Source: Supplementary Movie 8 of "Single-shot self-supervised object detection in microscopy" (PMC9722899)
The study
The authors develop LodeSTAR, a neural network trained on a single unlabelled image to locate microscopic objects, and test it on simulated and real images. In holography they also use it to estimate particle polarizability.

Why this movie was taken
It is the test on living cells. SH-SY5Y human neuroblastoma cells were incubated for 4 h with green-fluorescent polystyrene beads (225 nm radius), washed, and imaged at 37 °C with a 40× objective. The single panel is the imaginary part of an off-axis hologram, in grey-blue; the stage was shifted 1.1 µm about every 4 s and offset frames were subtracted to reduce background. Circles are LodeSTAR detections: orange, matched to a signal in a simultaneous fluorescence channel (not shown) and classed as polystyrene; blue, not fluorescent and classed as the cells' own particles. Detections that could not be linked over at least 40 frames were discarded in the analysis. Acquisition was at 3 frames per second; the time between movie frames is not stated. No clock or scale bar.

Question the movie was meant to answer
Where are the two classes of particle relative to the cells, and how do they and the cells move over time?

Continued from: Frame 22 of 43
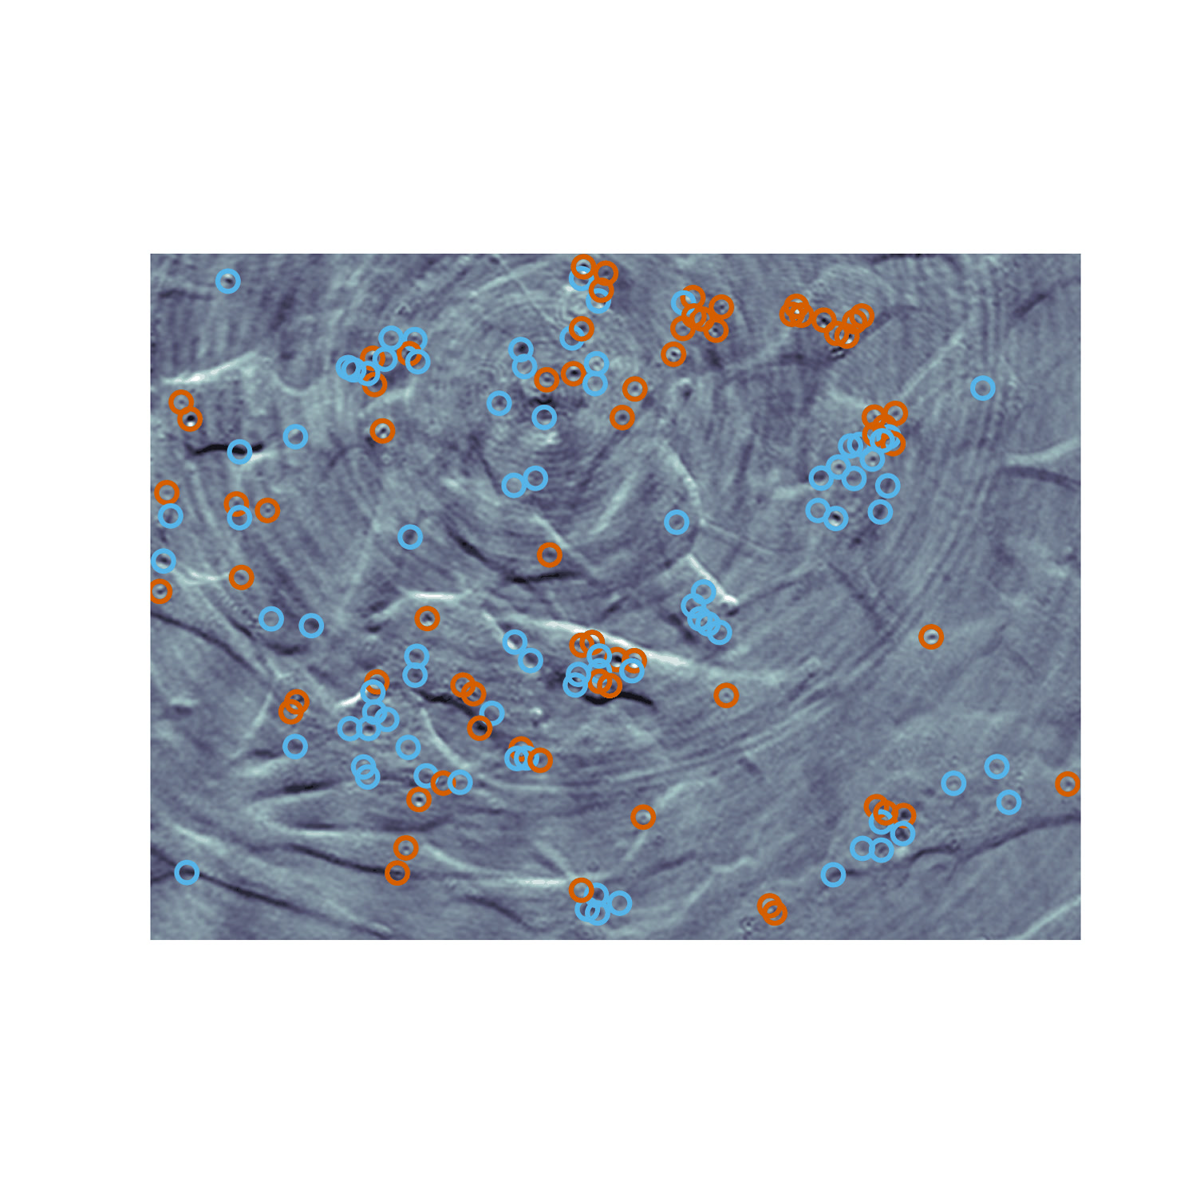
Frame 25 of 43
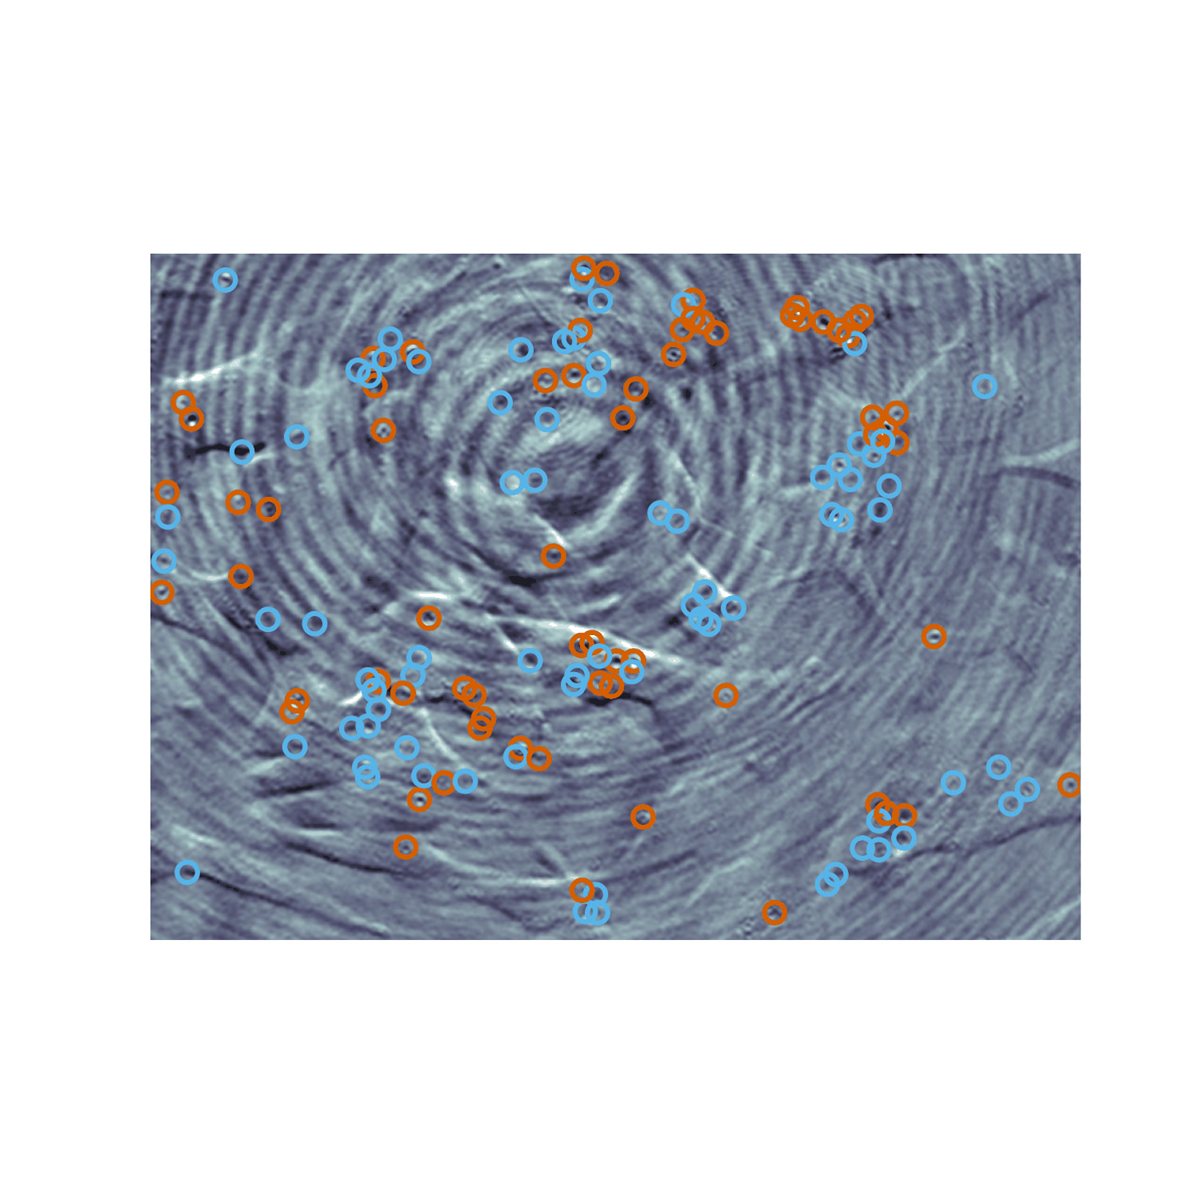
The cells still hold most beads and organelles in place: the bead row under the long margin and the upper-left group largely keep their spacing, and no margin clearly advances or retracts over this interval. The marks that persist fit confinement inside cells, or attachment for surface beads.

A native mark reappears on the bright process tip, exactly where one was marked until shortly before. A dark spot stayed visible there in the gap, so the tip organelle or structure never left and only its detection lapsed; nothing needs to have travelled up from the adjoining native file. A companion beside the lone native particle above that file persists as the rings fade and return, so it is probably a real neighbour missed before.

In the upper-right bead cluster, a native mark appears against the lowest bead without replacing it, which could mean a neighbouring organelle or ambiguous fluorescence matching. A bead mark drops out of the neighbouring file with no path leading away. The lower-edge pair loses one mark right after its apparent turning, so I now trust that rotation less. The isolated native mark in the central cells vanishes as the rings clear and was probably spurious.

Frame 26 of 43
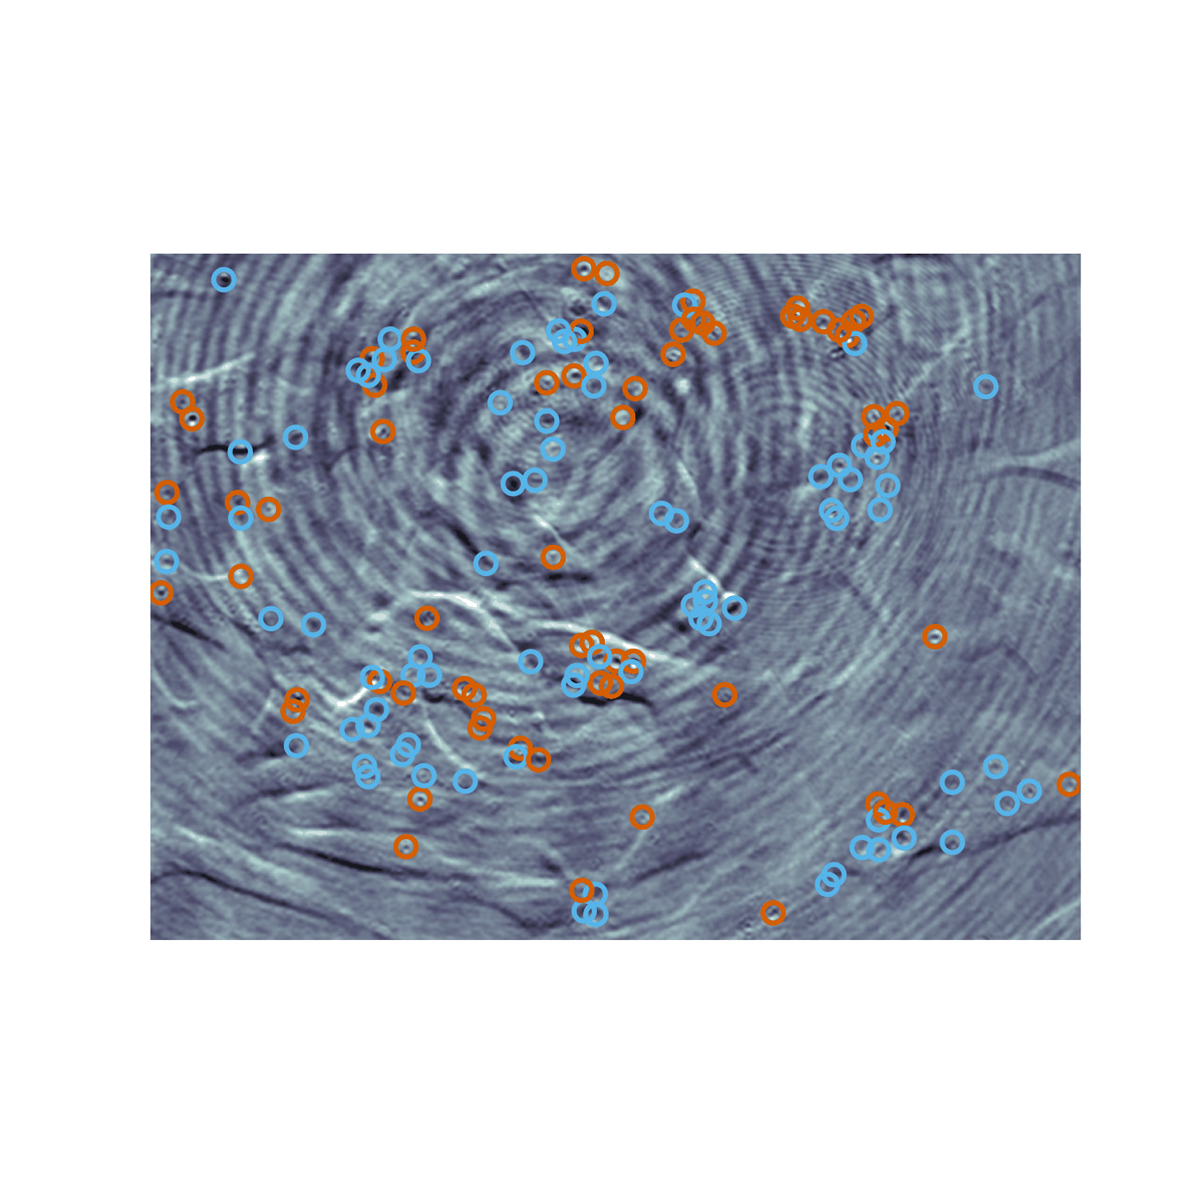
The cells still keep nearly all their beads and organelles confined: the bead row under the long margin, the right-hand pool and the lower-right group keep their arrangement, and the margins neither advance nor retract. No particle makes a traceable run, so tethering or crowding remains likelier than sustained motor transport.

In the upper-left group, one bead mark becomes two overlapping ones. These are probably close neighbours, perhaps sharing a vesicle, since no bead visibly arrives. A third native mark in the upper cells and a sixth beside the bright process tip likewise join existing organelles and more probably reveal packing than delivery. A bead mark between two native ones in the lower-left cells drops out without visible movement, probably lost detection.

One of the paired native particles near the ring centre switches from bright to dark while staying put, probably because interference altered its contrast rather than its contents. Newly marked isolated organelles, one beside a dark margin and one below the upper cells, remain uncertain until they persist.

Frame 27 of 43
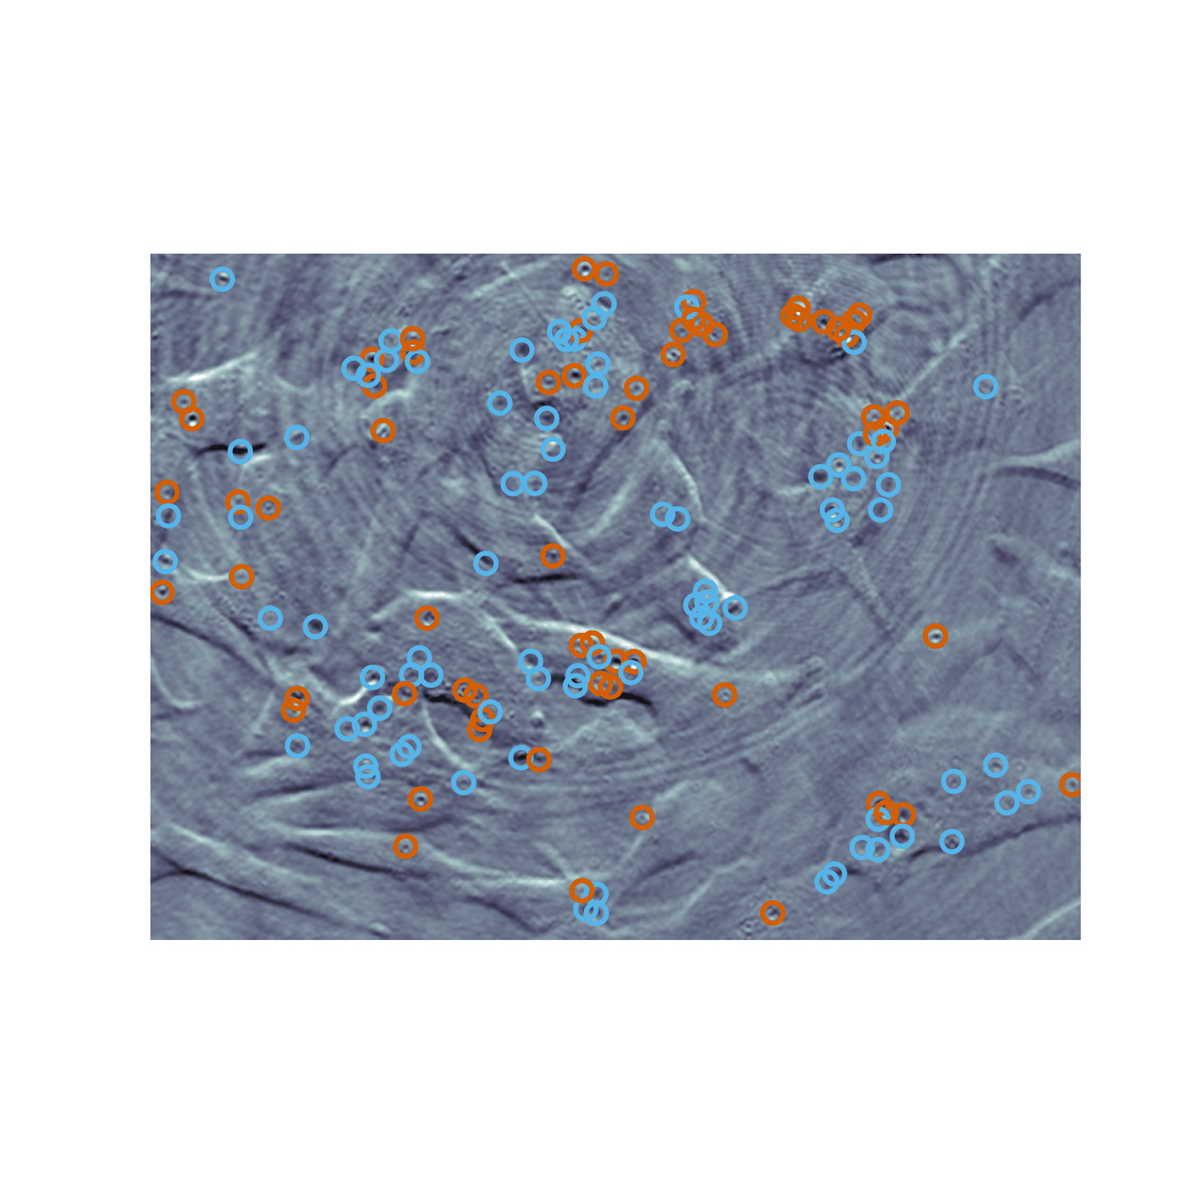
The cells keep their cargo local, and with the interference rings faded their margins and crossing processes prove to be where they were. Within the dense native group left of the bead row, three neighbouring organelles shift by up to about a quarter of a marker's width, one up and to one side, the others the opposite way. Such unmatched small steps suit independent jiggling in crowded cytoplasm better than drift of the whole cell or shared transport, though localisation error remains possible. Beads in the row barely move.

The dark spot in the native pair near the ring centre fades while the particle stays put, supporting interference rather than altered vesicle contents.

Two bead marks beside native ones drop out in the lower-left cells, and a native mark joins the bead file above the short dark margin. No path links these changes, so patchy detection or fluorescence matching is likelier than release or delivery. The isolated native mark beside a dark margin persists, but it sits at that margin's end and might be cell edge rather than vesicle.

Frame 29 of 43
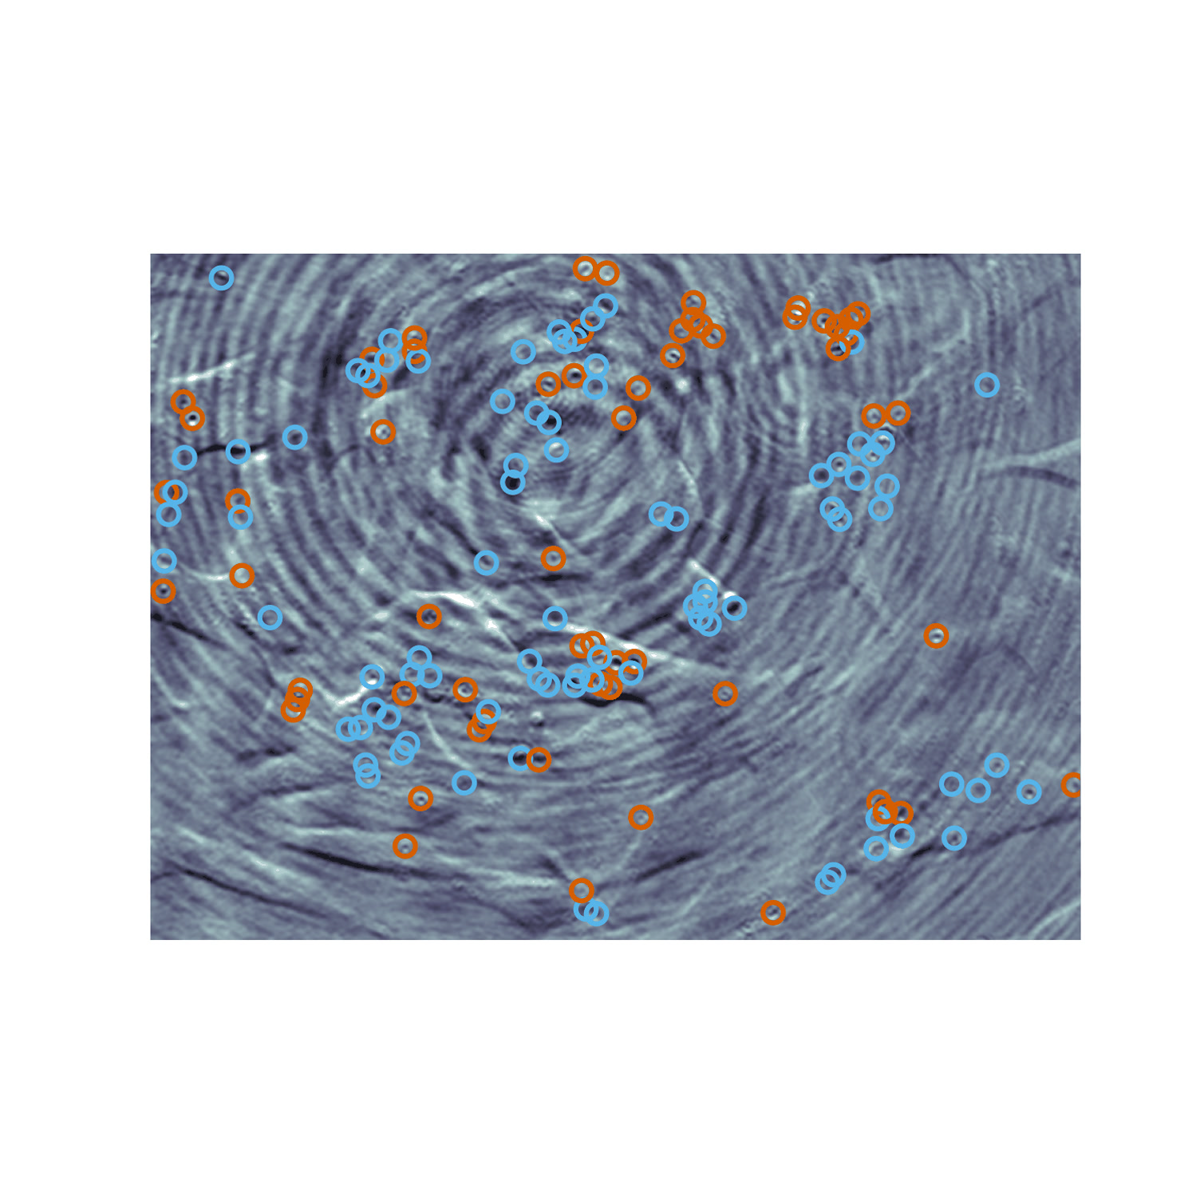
The cells still keep nearly all their cargo local: the bead row under the long margin, the native file near the bright process tip and the right-hand pool hold their places, and no margin visibly advances or retracts through the returning rings.

The native pair at the ring centre seems to turn from side by side to stacked, but a third mark appeared above the left one before the right one vanished. That order argues against two organelles rotating, and for a third becoming detectable as another was lost. In the lower-right group, one native mark drops out as another appears slightly more than a marker's width away; a fast hop is possible, but changed detection is likelier.

The bead pair left of the dense native group becomes a trio and stays so, probably a missed neighbour in a packed cluster. A native mark appears on the long margin as the rings return. It lies about three marker widths along from the doubtful one that vanished early on, so it is a different object, and it too could be cell edge rather than vesicle.

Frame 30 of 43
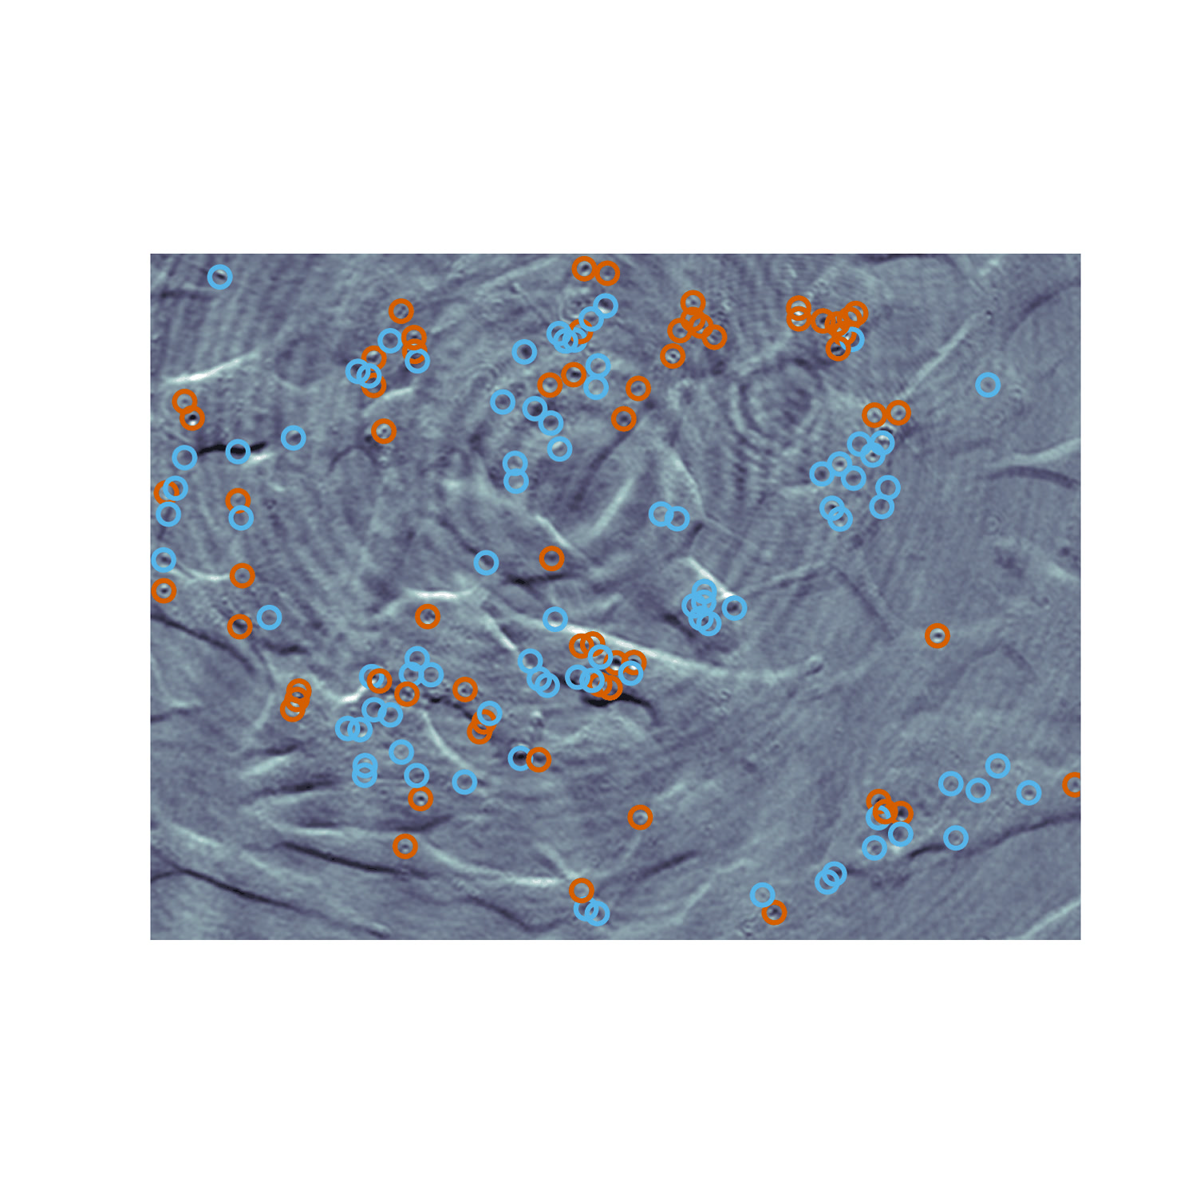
The cells still keep beads and organelles local, and as the rings fade over most of the field, their margins and crossing processes have not moved. Among the upper cells, two neighbouring native particles separate by about a quarter of a marker's width, a step that could be independent jiggling but is close to localisation error, especially as the rings change.

In the lower-left cells, one of two overlapping native marks drops out while another appears just over a marker's width away. A short hop is possible, but no path links them, so changed detection is likelier. New bead marks appear on a dense spot near a lone native particle, beside a native mark in the dense group, and at the outer end of the upper-left group. With washed cells and no visible arrivals, these are probably missed beads.

The native mark on the long margin survives the fading rings, weakening my view that it is not a vesicle.

